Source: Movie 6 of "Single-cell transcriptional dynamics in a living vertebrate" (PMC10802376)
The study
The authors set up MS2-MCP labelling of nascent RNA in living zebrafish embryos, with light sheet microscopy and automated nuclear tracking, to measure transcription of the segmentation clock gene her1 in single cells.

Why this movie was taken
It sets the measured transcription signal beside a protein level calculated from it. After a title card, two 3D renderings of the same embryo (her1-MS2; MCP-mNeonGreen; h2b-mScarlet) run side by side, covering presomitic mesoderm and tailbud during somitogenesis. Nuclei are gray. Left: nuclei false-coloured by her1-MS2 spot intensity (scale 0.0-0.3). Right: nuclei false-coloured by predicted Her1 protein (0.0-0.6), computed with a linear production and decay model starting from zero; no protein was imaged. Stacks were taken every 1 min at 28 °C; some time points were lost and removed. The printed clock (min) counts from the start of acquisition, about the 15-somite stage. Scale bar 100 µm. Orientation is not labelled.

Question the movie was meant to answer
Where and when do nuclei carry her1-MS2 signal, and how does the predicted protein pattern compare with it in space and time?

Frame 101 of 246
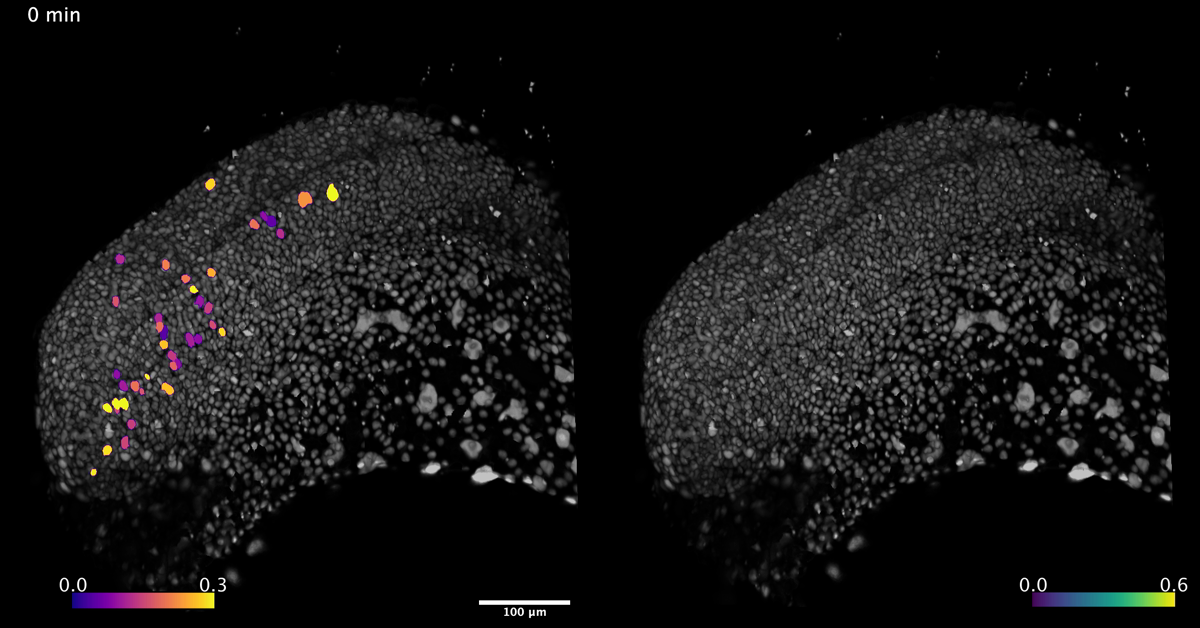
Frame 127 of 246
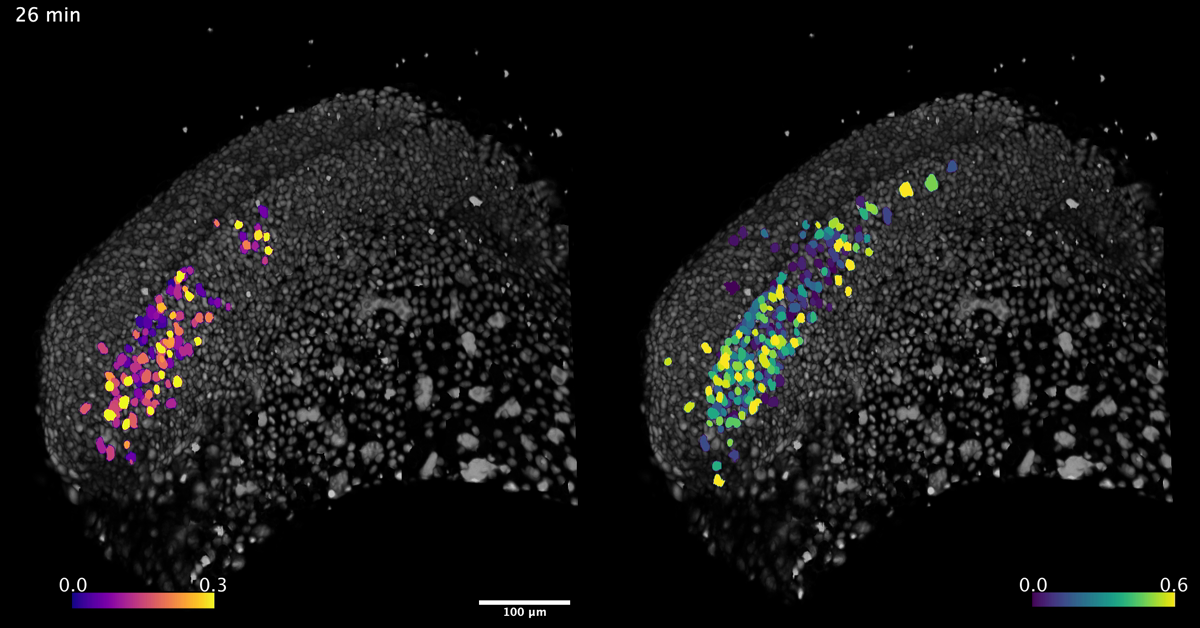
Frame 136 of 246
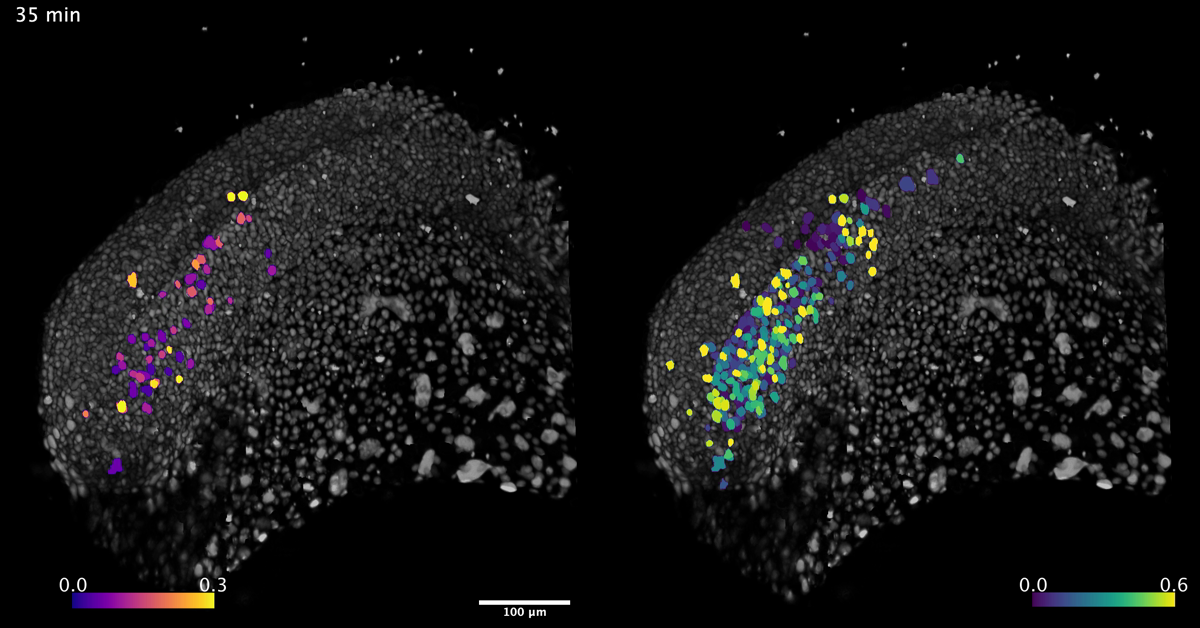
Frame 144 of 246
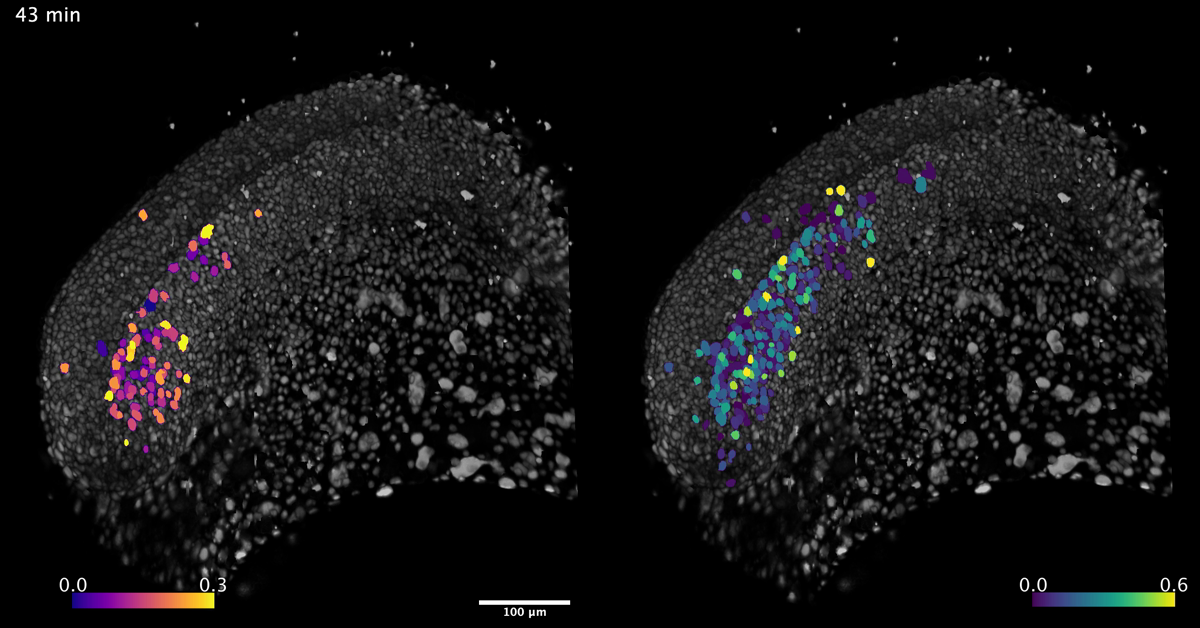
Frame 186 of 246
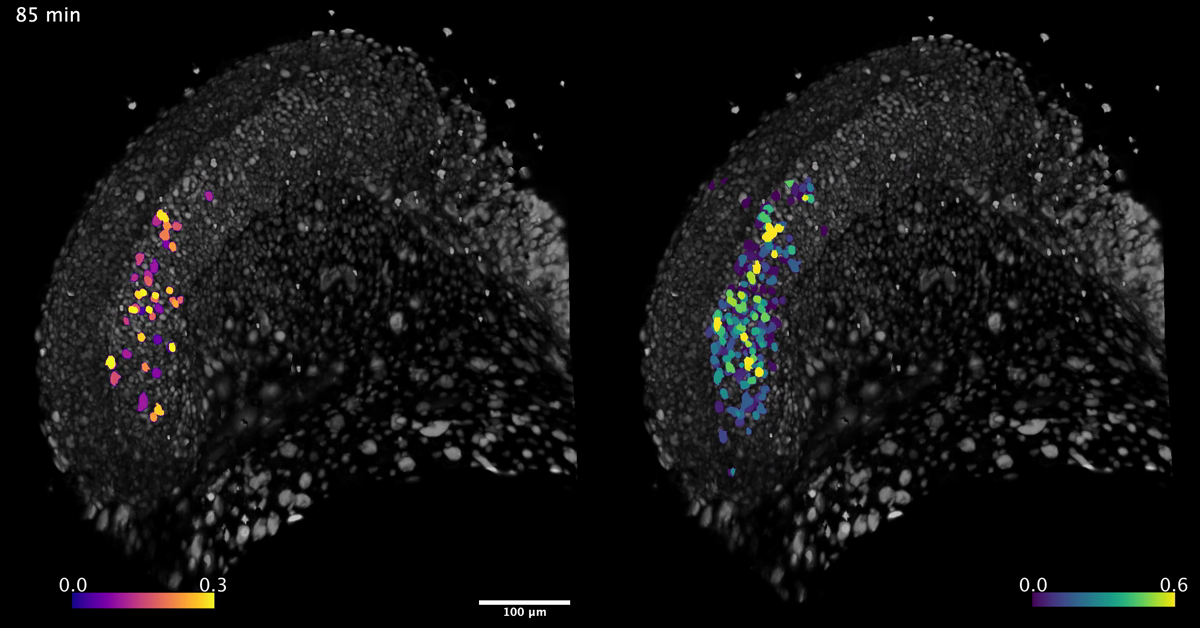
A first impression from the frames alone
Isolated anterior cells fire strongly for about 20 min, and the same site fires weakly at 40-47 min. Seen: a few large, isolated nuclei are at or near the top of the scale at 0, 5, 12 and 19 min. One position is active in all four sampled frames while a neighbour is active only in some. At 26 min the site is silent, and at 40 and 47 min a single weak nucleus is active at nearly the same place. Weak lone nuclei also appear ahead of the wave at 75-85 min, and one at 138 min. Inference: cells near segmentation may have one long last pulse, then sometimes a weak extra pulse after the wave has passed, a damped echo rather than a clean stop. Different cells, segmentation errors or non-clock cells are possible.

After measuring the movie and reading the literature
Lone anterior her1 flashes: no proven clock echo
A few isolated nuclei ahead of the travelling wave in one zebrafish tail do light up for her1 transcription, but the later weak flash is in a different tracked nucleus from the early strong ones, so it is not shown to be a fading echo of their last clock pulse.

What would decide this, raw MS2 spots with somite boundaries, is not in the movie. The cause of these signals is therefore untested, and everything below comes from one embryo.

As presomitic cells mature, their clock slows and stops. The first reader saw strongly transcribing nuclei ahead of the main anterior group, then a weak nucleus at nearly the same place about 20 minutes later, and proposed a long last pulse followed by a damped echo.

The early activity is there. Nucleus c1 is coloured in 19 of 21 frames from 0 to 20 min. Its neighbour c2 is on at 0-1 and 13-20 min, and a third, c3, at 7 and 9-13 min. A 21-minute run is unusual: 0 of 537 other linked objects reached 20 min, though crowding breaks many links. c1's mask is about twice the usual area, so merged nuclei may have joined separate bursts. The authors list merging among tracking errors, but the projection cannot prove it here.

The echo fails as named. Nuclei stay coloured in the predicted-protein panel while protein decays, so labels can be followed. In frames 141-143 the labels of c1 and c2 are visible beside the newly active c4. c4 is a different tracked nucleus without an earlier coloured pulse, and its predicted protein reaches the top of the scale.

Some measurements favour a wider echo idea. Two of the three early labels fire again between the reader's sampled frames: c3 at 28-31 min and c2 at 49-50 min. About 5 of 44 anterior protein tracks have a clearly lower late peak, and 23 of 44 have more than one peak, partly from saturation splits. Against it, c1 does not re-fire, c3's second pulse is saturated and its label jumps, and c2's lasts two frames with an unstable mask. With about one tracking error per five trajectories and 4% false-positive spots, a restart is not established.

Registration at 0 min puts c1-c3 about 25-80 um posterior to the axis tip, set at the last formed somite. That would favour forming or prospective somites, where Her1-YFP tracking finds most last peaks. Later the site should be nearer formed somites, where the authors report raised false detections and fixed-tissue counts show clock genes off. Nearby debris was tested and is not significantly close.

The source plots these nuclei in Figs 3 and 4 and a 30-minute burst in Fig. 5. Figs 1, 2 and 6 were not viewed. Movies 4 and 5 appear to be the same data. The conservative reading is variable final bursts plus segmentation and detection uncertainty.

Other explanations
1. Damped echo in the same cells, about 10%. For: c2 and c3 re-fire (2 of 3 early labels); about 5 of 44 anterior tracks have a lower, later protein peak. Against: the named echo c4 is another label; c1 does not re-fire; c3's second pulse is saturated, not damped; c2's lasts two frames; tracking errors are about 1 per 5 trajectories and spot false positives 4%. No matched count of such low late peaks was made in the posterior tracks (74 of 102 of which have two or more peaks).
2. Purely false spots from debris or MCP background, about 12%. For: Methods report raised false positives in formed somites; c4, c2 at 49-50 min and c1 at 8-14 min lie about 1-5 px from bright gray specks. Against: random placement of the same mask is as close in mostly 0.1-0.2 of trials and other frames are far from specks; early signals project posterior to the axis tip.
3. Non-clock cells with large nuclei, about 5%. For: large masks. Against: by eye, gray nuclei at the site are not larger.
4. A moving spatial filter switching off c1 and c2 at minute 21, about 5%. For: simultaneous loss. Against: c3 and c4 are coloured at or beyond that site later.

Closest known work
- PMC11643631 (opened in passages; Rohde et al. 2024), nearest: single-cell Her1-YFP tracking. Of the cells backtracked from one somite (n=233), most made their last peak in the prospective somite S-1, not simultaneously. Same: a variable last pulse per cell at arrest. Differs: protein, not nascent RNA. Left as new: only the possible short later burst in c2 and c3, unproven.
- PMC5989725 (opened in passages; Keskin 2018): her1 smFISH in fixed embryos; clock expression switches off in segmented somites (about 3 her1 dots per cell as background) and noise rises anteriorly.
- PMC10102234 (abstract only): Ripply removes Tbx6 and stops clock expression.
- PMC13522979 (published version of the source): not in the open collection.

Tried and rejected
- Bright-speck adjacency as proof of artefact: not unusual against random placement.
- A fixed spatial cut explaining the minute-21 switch-off: later signals occur at the same site.
- Duplicated or spliced frames: frames 101 and 102 are identical; none at the switch-off.
- Gray-peak count per mask to prove merging: 1-2 peaks per mask, which density alone would give.
- Axis registration beyond frame 101: Movie 7's camera rotates and the correlation falls to 0.65.
- Echo rate from all anterior tracks: 23 of 44 have two or more peaks, but saturation and linking errors split peaks, so no reliable rate. My first draft said most anterior tracks show one main peak; the count does not support that and it is withdrawn.

